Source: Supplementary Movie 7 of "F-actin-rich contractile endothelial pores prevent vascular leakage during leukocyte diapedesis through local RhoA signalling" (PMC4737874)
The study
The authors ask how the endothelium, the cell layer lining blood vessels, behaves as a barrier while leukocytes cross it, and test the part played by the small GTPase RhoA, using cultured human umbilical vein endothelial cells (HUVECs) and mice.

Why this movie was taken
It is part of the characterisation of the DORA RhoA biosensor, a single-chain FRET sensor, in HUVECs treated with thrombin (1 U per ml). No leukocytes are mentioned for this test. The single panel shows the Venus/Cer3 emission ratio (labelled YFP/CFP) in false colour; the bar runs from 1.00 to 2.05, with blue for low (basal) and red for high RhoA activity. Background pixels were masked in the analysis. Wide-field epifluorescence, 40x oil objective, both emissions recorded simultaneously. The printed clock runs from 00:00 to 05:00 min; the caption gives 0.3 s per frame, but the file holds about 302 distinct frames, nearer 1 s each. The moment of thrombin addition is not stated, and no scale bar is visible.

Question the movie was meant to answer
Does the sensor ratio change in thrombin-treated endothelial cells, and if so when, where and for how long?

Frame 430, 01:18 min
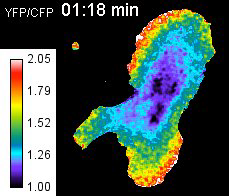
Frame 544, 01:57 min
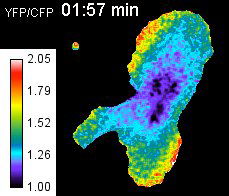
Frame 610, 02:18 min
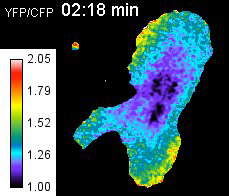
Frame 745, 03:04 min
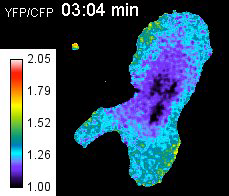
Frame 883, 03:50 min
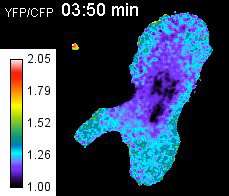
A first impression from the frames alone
RhoA activity retreats along one margin into a small persistent patch instead of fading evenly. Seen: at the maximum (01:18-01:32) nearly the whole flank is high. From about 02:13 the stretch nearer the bay fades first. By 02:34 a compact shoulder patch still reads about 1.6-1.8 while the rest of the flank is about 1.3-1.5, and a remnant near 1.5-1.6 is visible at 03:05. Averages over the whole flank, on which the notes based 'similar decay everywhere', could hide this. Inference: a local pool of RhoGEF, slower GAP access or slower release of the sensor could prolong the signal there. The shoulder also held some of the highest readings at the maximum, so equal fractional decay from a higher start is the main rival explanation.

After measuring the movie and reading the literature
RhoA signal fades slowest at one shoulder
In the one thrombin-treated blood-vessel lining cell shown, the RhoA sensor signal rises almost together around the edge but takes roughly 20 to 45 seconds longer to fall by half at one shoulder than at stretches a little to either side, even where those rose about as much; the cause is untested.

What cannot be tested comes first. This is one cell, no other movie of the paper shows the active sensor under thrombin, and there are no raw channels or GEF and GAP markers. The pattern can be measured; its repeat and its cause cannot.

RhoA activity rises almost together around this cell's margin, about 35 s after the thrombin card. It does not fade together. With each stretch scaled to its own baseline and peak, half-decay comes at 128-146 s near the bay, 150-162 s mid-flank, 166-172 s at the shoulder and 130-144 s round the apex. Fixed pixels agree: shoulder 174 s [172-181], bay 144 s, apex 146 s. The four shoulder segments are the slowest four with three peak windows, and odd and even frames agree. The part of the flank above 1.5 shrinks to the shoulder and then vanishes by 174 s. So the retreat is real in this cell.

A higher start is not enough to explain it: six flank segments with a similar rise halve at 138-164 s, four at the shoulder at 172-184 s.

Several measurements narrow the claim. Rise and half-time correlate along the flank, and after scaling the slow zone spreads inward across the lobe. The middle flank is only some 8 s faster, and the lower-lobe margin matches the shoulder in absolute ratio, being faster only because its baseline is higher. With a later baseline one shoulder segment loses its lead. The secure contrast is shoulder against bay and apex sides of the same lobe.

Clipping, mask movement and wash-in do not explain it. The mutant cell stays flat in 30 of 30 segments, and a HeLa cell shut off by pyrilamine halves in 25-35 s in 29 of 29. Local dim Cer3 or focus remains open.

Cause is inference. A slow early fall followed by an ordinary one suggests longer-lasting activating input, and fast HeLa shut-off shows that the sensor can release quickly. But the equal-level test is mixed, so slower GAP access is not excluded.

The paper prints this cell at 02:30 with an arrowhead on the shoulder and calls the response fast and transient, without comparing regions. The nearest study, PMC4857094, reports regional differences in response size and persistent zones under nocodazole. Only the local difference in decay time is left as new: a modest case of known heterogeneity.

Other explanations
1. Equal fractional decay from a higher start (the first reader's main rival). Against: own-peak scaling removes it; matched-rise segments still differ. For a related form, in which decay is slower than proportional from a high level: r = 0.81 between rise and half-time, and the shoulder and lower margin overlap in absolute ratio. About 12% as the whole cause; likely a contributor to how striking the patch looks.

2. Slower GAP access or GTP hydrolysis at the shoulder. For: early slow fall, and 1.6 to 1.5 is slower there. Against: 1.5 to 1.4 is not. About 22%.

3. Slow sensor release, or diffusion and redistribution in a broad lobe. For: slow zone extends inward. Against: bay and lower-lobe interiors are not slower than their edges. About 15%.

4. Artefact of mask or edge movement, clipping, registration, dim Cer3 or focus. Against: fixed pixels agree; shoulder segment area stays within about 6% of its start to 220 s, while the apex mask jumps about 30%, and clipping is 2.5% at the shoulder against 7% at the faster lower margin; the delay persists 14-28 px inside. A brief dip in area at about 250 s, possibly focus, falls after the event. Local Cer3 brightness and focus cannot be checked. About 9%.

5. Uneven thrombin arrival. Against: half-rise 65.1-67.1 s in six regions. About 2%.

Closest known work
Nearest, PMC4857094 (opened): RhoA/B/C sensors in human endothelial cells with thrombin. Same: peripheral, transient RhoA activity, and regions of one cell differing in maximal change (RhoA 93% peripheral, 33% central); persistent zones after nocodazole. Differs: amplitude, not decay time, is compared between regions after thrombin. What is left as new is only the local difference in decay time along one margin, in one cell.

PMC4592971 (opened): DORA RhoA in HeLa; peripheral activation, return to baseline with antagonist, gradient explained by separated GEF and GAP. Differs: no decay map found in passages read.

PMC6125323 (opened): thrombin and histamine raise RhoA FRET at endothelial borders, at fixed times. Differs: no segment kinetics.

PMC2603592, PMC4766498 (search openings only, not opened): subcellular RhoA in migrating or protruding cells.

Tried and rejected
Higher start as the sole cause (matched rises). Clipping, wash-in and mask movement. Choice of peak window. Sensor-independent drift, as far as a different mutant cell can show. Rejected on my own side: that the shoulder outlasts every other place (lower margin equal in absolute ratio); that the patch is compact after scaling; that its final decay rate is clearly slow. The single-exponential constants in a check (shoulder 110 s, others 52-73 s) are not used, because the shoulder curve is not exponential. I also withdraw the earlier wording that RhoA rises within seconds of thrombin: the card is at 00:30 and half-rise is at about 65-67 s.

